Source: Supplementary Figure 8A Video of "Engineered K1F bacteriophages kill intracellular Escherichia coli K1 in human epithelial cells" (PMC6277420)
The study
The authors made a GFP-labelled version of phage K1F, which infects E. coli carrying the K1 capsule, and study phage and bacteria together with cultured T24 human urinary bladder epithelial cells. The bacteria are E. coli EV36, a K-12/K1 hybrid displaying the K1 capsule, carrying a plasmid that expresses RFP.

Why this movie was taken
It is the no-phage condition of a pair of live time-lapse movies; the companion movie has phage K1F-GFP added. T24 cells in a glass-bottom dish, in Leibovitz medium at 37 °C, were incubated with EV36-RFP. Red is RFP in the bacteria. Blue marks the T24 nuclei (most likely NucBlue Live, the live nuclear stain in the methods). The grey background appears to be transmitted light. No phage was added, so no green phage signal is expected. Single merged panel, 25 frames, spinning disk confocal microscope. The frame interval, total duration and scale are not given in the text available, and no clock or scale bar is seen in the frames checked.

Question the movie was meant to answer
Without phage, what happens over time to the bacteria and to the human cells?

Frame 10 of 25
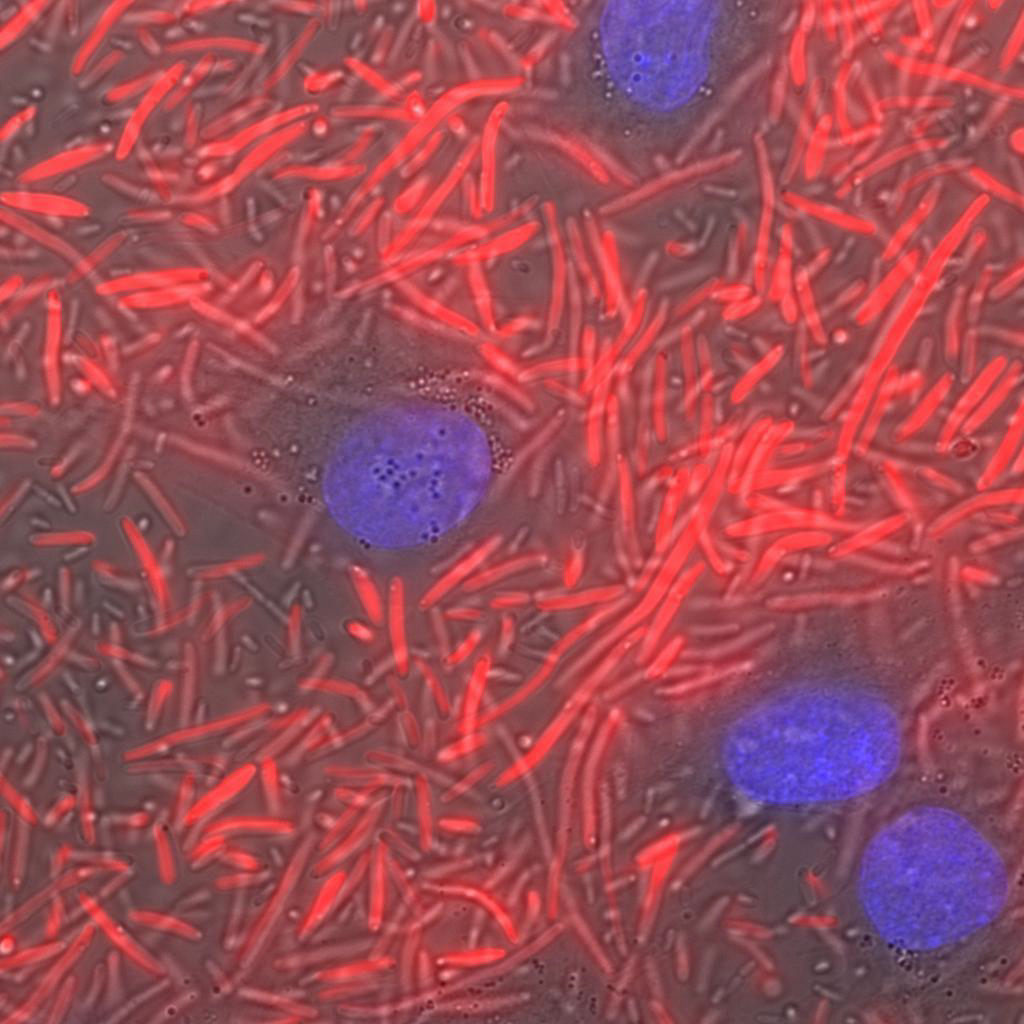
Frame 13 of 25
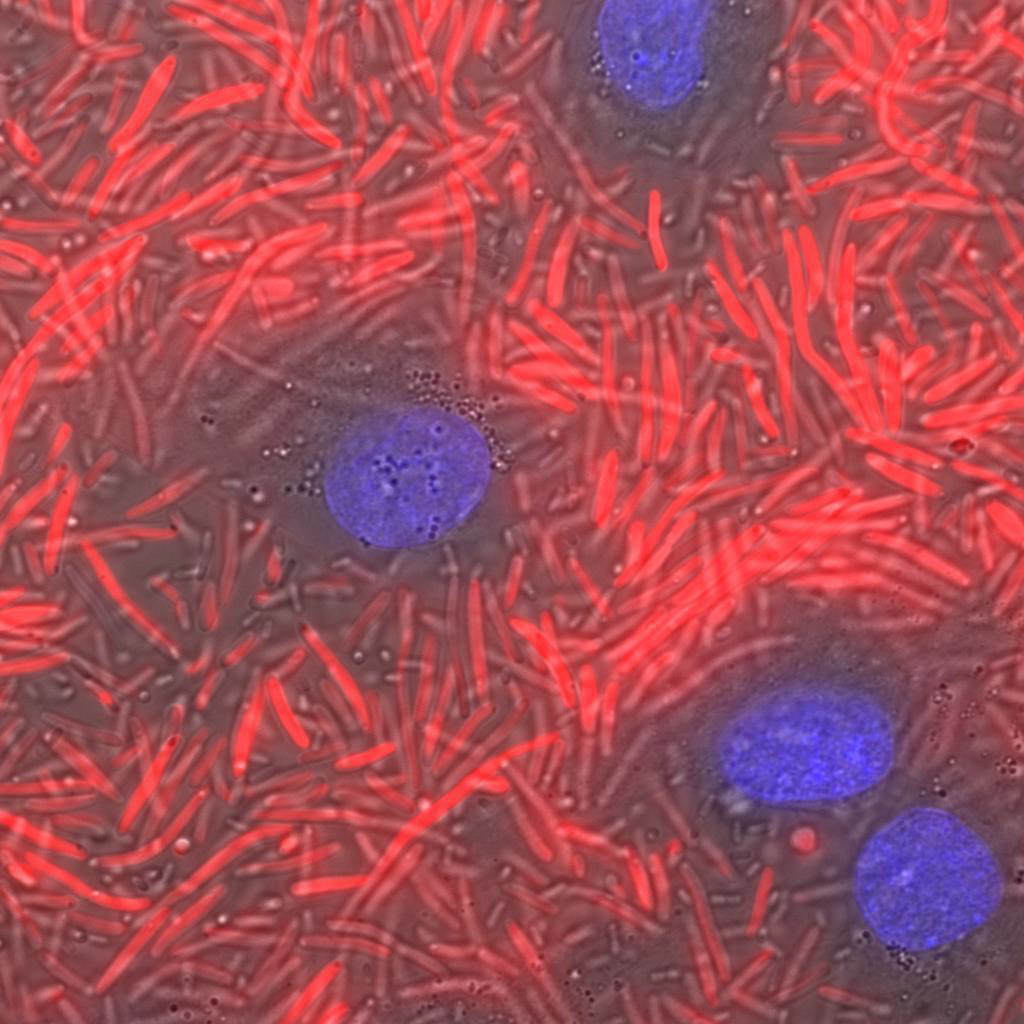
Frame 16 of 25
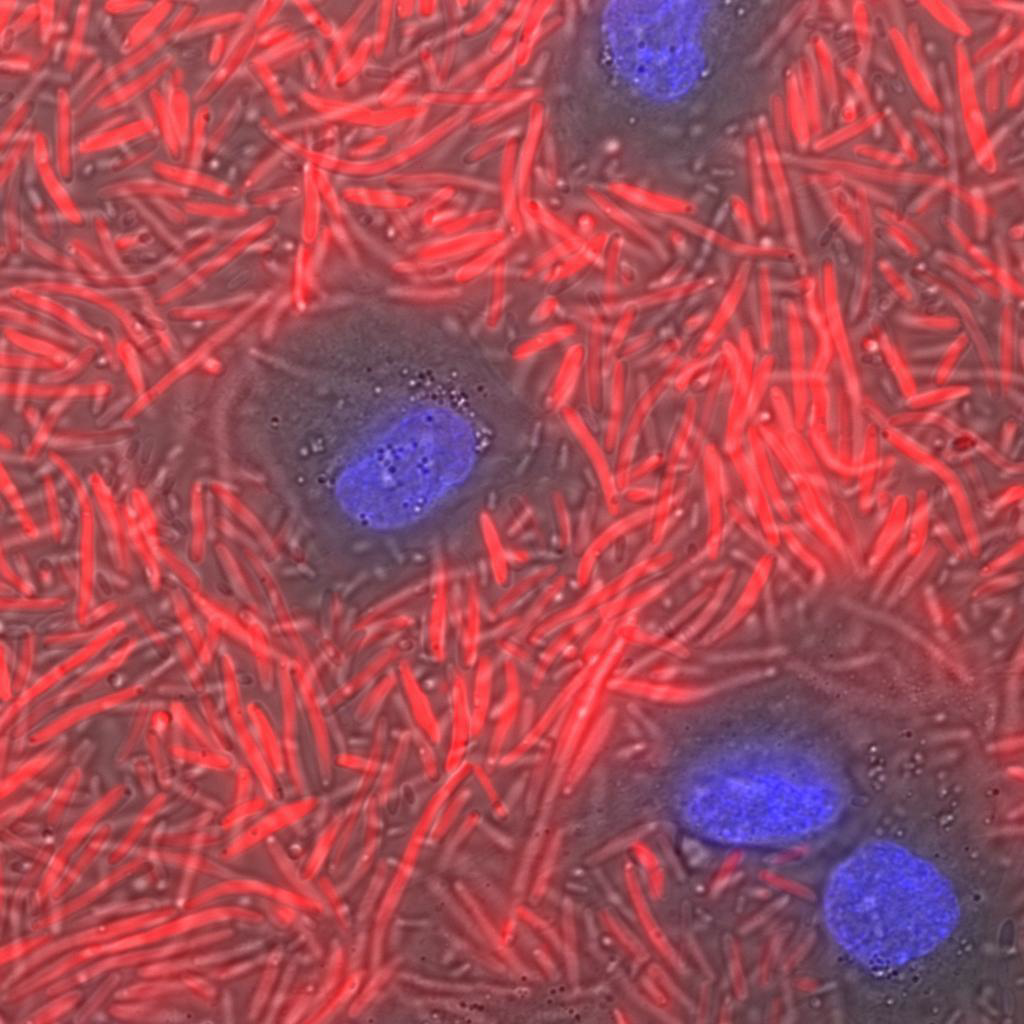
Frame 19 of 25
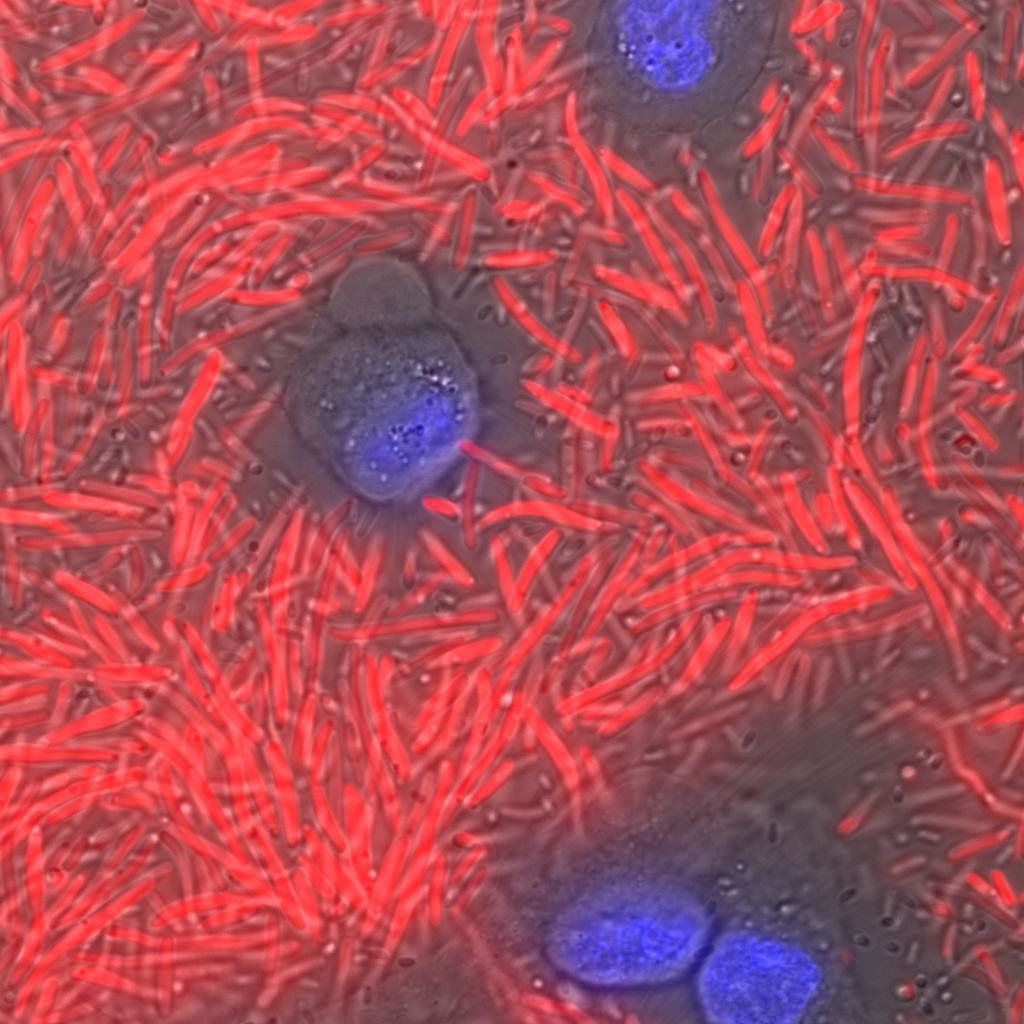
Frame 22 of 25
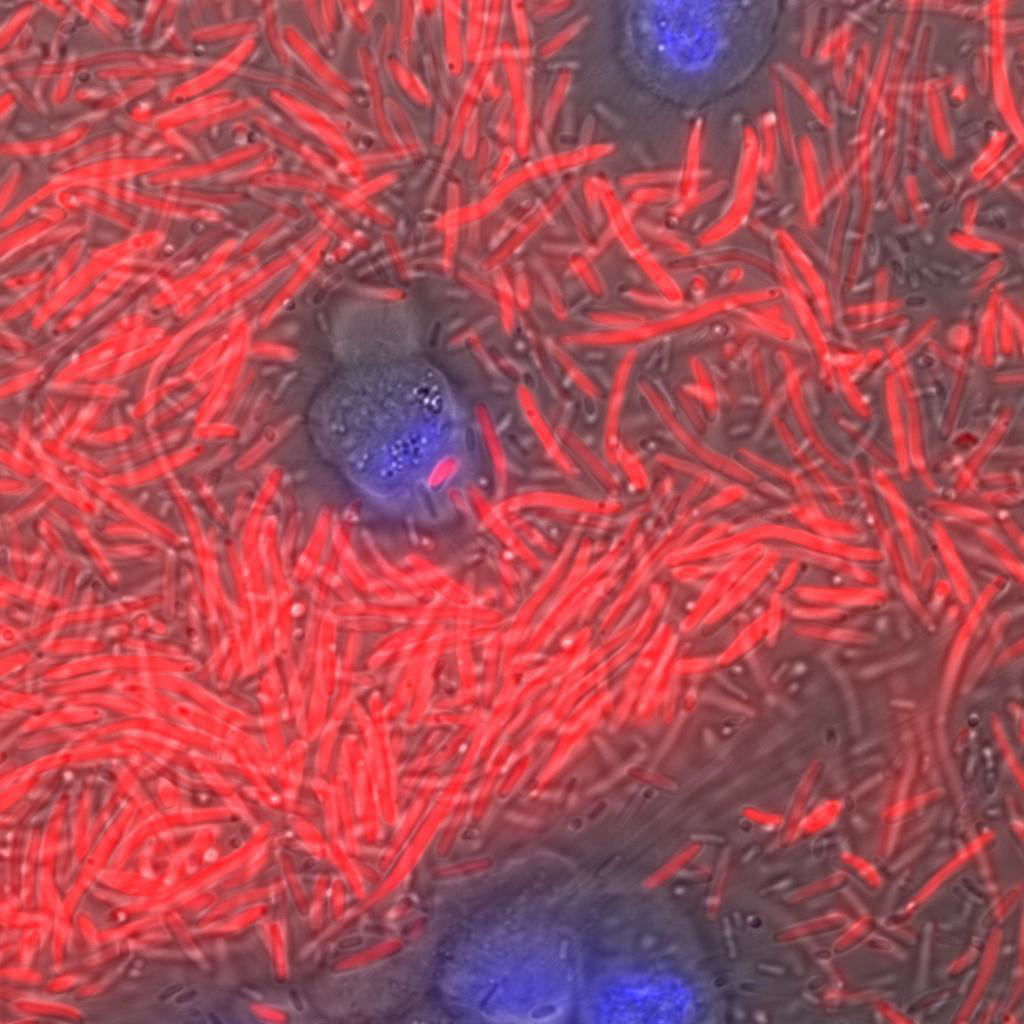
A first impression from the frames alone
Separated host cells begin to change almost together, shortly after bacterial filling levels off. Seen: after a long quiet spell, the central nucleus narrows, the top nucleus becomes more indented and the lower pair starts its second displacement, all within about frames 15-17, although these cells are well apart. The earlier notes put the levelling of open ground and the slowing of the RFP rise at about frame 13. Later outcomes are staggered, but onset looks nearly shared. Inference: a common soluble threshold such as oxygen, pH, nutrient or a secreted product fits better than independent bacterial contacts. Cumulative light dose could also act on all cells at once.

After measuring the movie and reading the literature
Human cells collapse nearly together among crowding bacteria
In one movie of human bladder cells among crowding E. coli without phage, all four nuclei in view (three separate cells or cell groups) leave their earlier trend in width and texture at the same frame, for a reason the movie does not test.

What is missing comes first. To say that a soluble bacterial signal or shortage strikes these cells, one needs T24 cells alone under the same light, spent medium without bacteria, and more fields. The paper offers none. The timing link that could be checked, bacterial filling levelling off at about frame 13, did not hold: coverage levels at frame 5, 14.5 or 19.5 depending on the threshold, and mean red rises to about frame 19.

What is seen is a near-shared onset. In 4 of 4 nuclei, in three separated units and one field, both width and blue texture leave their frame 8-13 trend at frame 15; area does so at frames 14-16. Fitted kinks in frames 8-18 span 2.2 frames for area and 2.1 for texture. The central nucleus loses about 30% of its area by frame 17, cell margins draw in and a bleb appears.

Several measurements go against a clean shared collapse. Brightness departs in 3 of 4 nuclei. Motion starts at about 15 in 3 of 4, but the top nucleus moves clearly only from about 19. The lower left nucleus hardly shrinks. The top nucleus narrows from the start and is cut by the frame edge. Area kinks spread over 8 frames if early frames are included. The quiet spell is only about frames 9-13. Chance agreement among three units within 2-2.5 frames is 3-4%, before allowing for choosing the event afterwards.

Duplicated frames, drift, focus and bleaching do not explain it; uneven timing or a disturbance of the dish cannot be fully excluded. Real time is unknown, since the legend implies about 120 pictures and the file holds 25.

Stress from dense bacteria is the most likely cause, about 45%. Red around the nuclei shows no clear rise at onset, weakly against local contact. Light dose is the main rival: nuclei in S7A and S7B survive 327 and 92 frames, but with sparse bacteria and no stated match in exposure. Pulling between cells and chance remain.

The source paper already says the bacteria grew and damaged the human cells, and the same bacterium collapses endothelial impedance. Nuclear indentation also appears in T24 cells without bacteria in Fig. 2. Only the near-shared onset in these four nuclei is left as new: a modest, single-field observation.

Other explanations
1. Cumulative light dose with the nuclear stain, alone or added to bacterial stress: about 25%. FOR: every cell shares the dose; PMC11468280 (opened) cannot exclude phototoxicity at objectives above 4x. AGAINST (weak): 2 nuclei in S7A stay intact over 327 frames, 2 in S7B over 92; the 1 nucleus in S8B changes early, then is steady to about frame 660. Exposures are not stated as matched.
2. Mechanical coupling between cells: about 10%. FOR: the central cell and lower pair start moving at nearly the same frame (14.8-15.7); cytoplasm is unlabelled, so contacts may exist. AGAINST: units 478 px or more apart; the top nucleus changes texture and width at 15 but moves only from about 19.
3. Chance with post hoc choice: about 15%. FOR: 3 units, many features and windows, area range 8.2 with frames 2-18. AGAINST: same-frame departure in 4 of 4 for two features; 3-4% under a uniform null.
4. A disturbance of dish, stage or frame timing near frame 14: about 5%. AGAINST: smooth sharpness, differing directions of motion; not fully excluded.

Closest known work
NEAREST: PMC6277420, the source (opened): same movie, same outcome in words. Left as new: the near-shared onset in 4 nuclei.
PMC7264188 (opened): EV36 on human brain endothelial cells; impedance falls over the first 10 h and ends >95% down at all doses; authors mention LPS. Same: population-wide host damage by EV36. Differs: cell type, no single-cell timing.
PMC11468280 (opened): Hoechst and light exposure; bears on the light rival only.
PMC10367136 (opened for search words only): EV36-RFP/K1F follow-up; returned passage is the infection method.
PMC7693008 (not opened, abstract): E. coli lowers medium pH during growth; no host cells.
Title and abstract searches showed no report of near-simultaneous single-cell collapse during E. coli overgrowth; not an exhaustive search.

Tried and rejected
Bacterial plateau at frame 13: rejected, threshold-dependent. Mixed features for different cells, as in my first comparison: replaced by the same feature and window for all four. Whole-frame registration for drift: failed. Frame spacing from bacterial correlation: uninformative beyond excluding duplicates. Top nucleus area: edge-confounded; corrected width depends on threshold. Watershed merges the lower pair from frame 20, and solidity shows trouble from 19, so fits to 19 are less reliable. Local contact load as trigger: no ring rise at onset in 4 of 4, but weak.

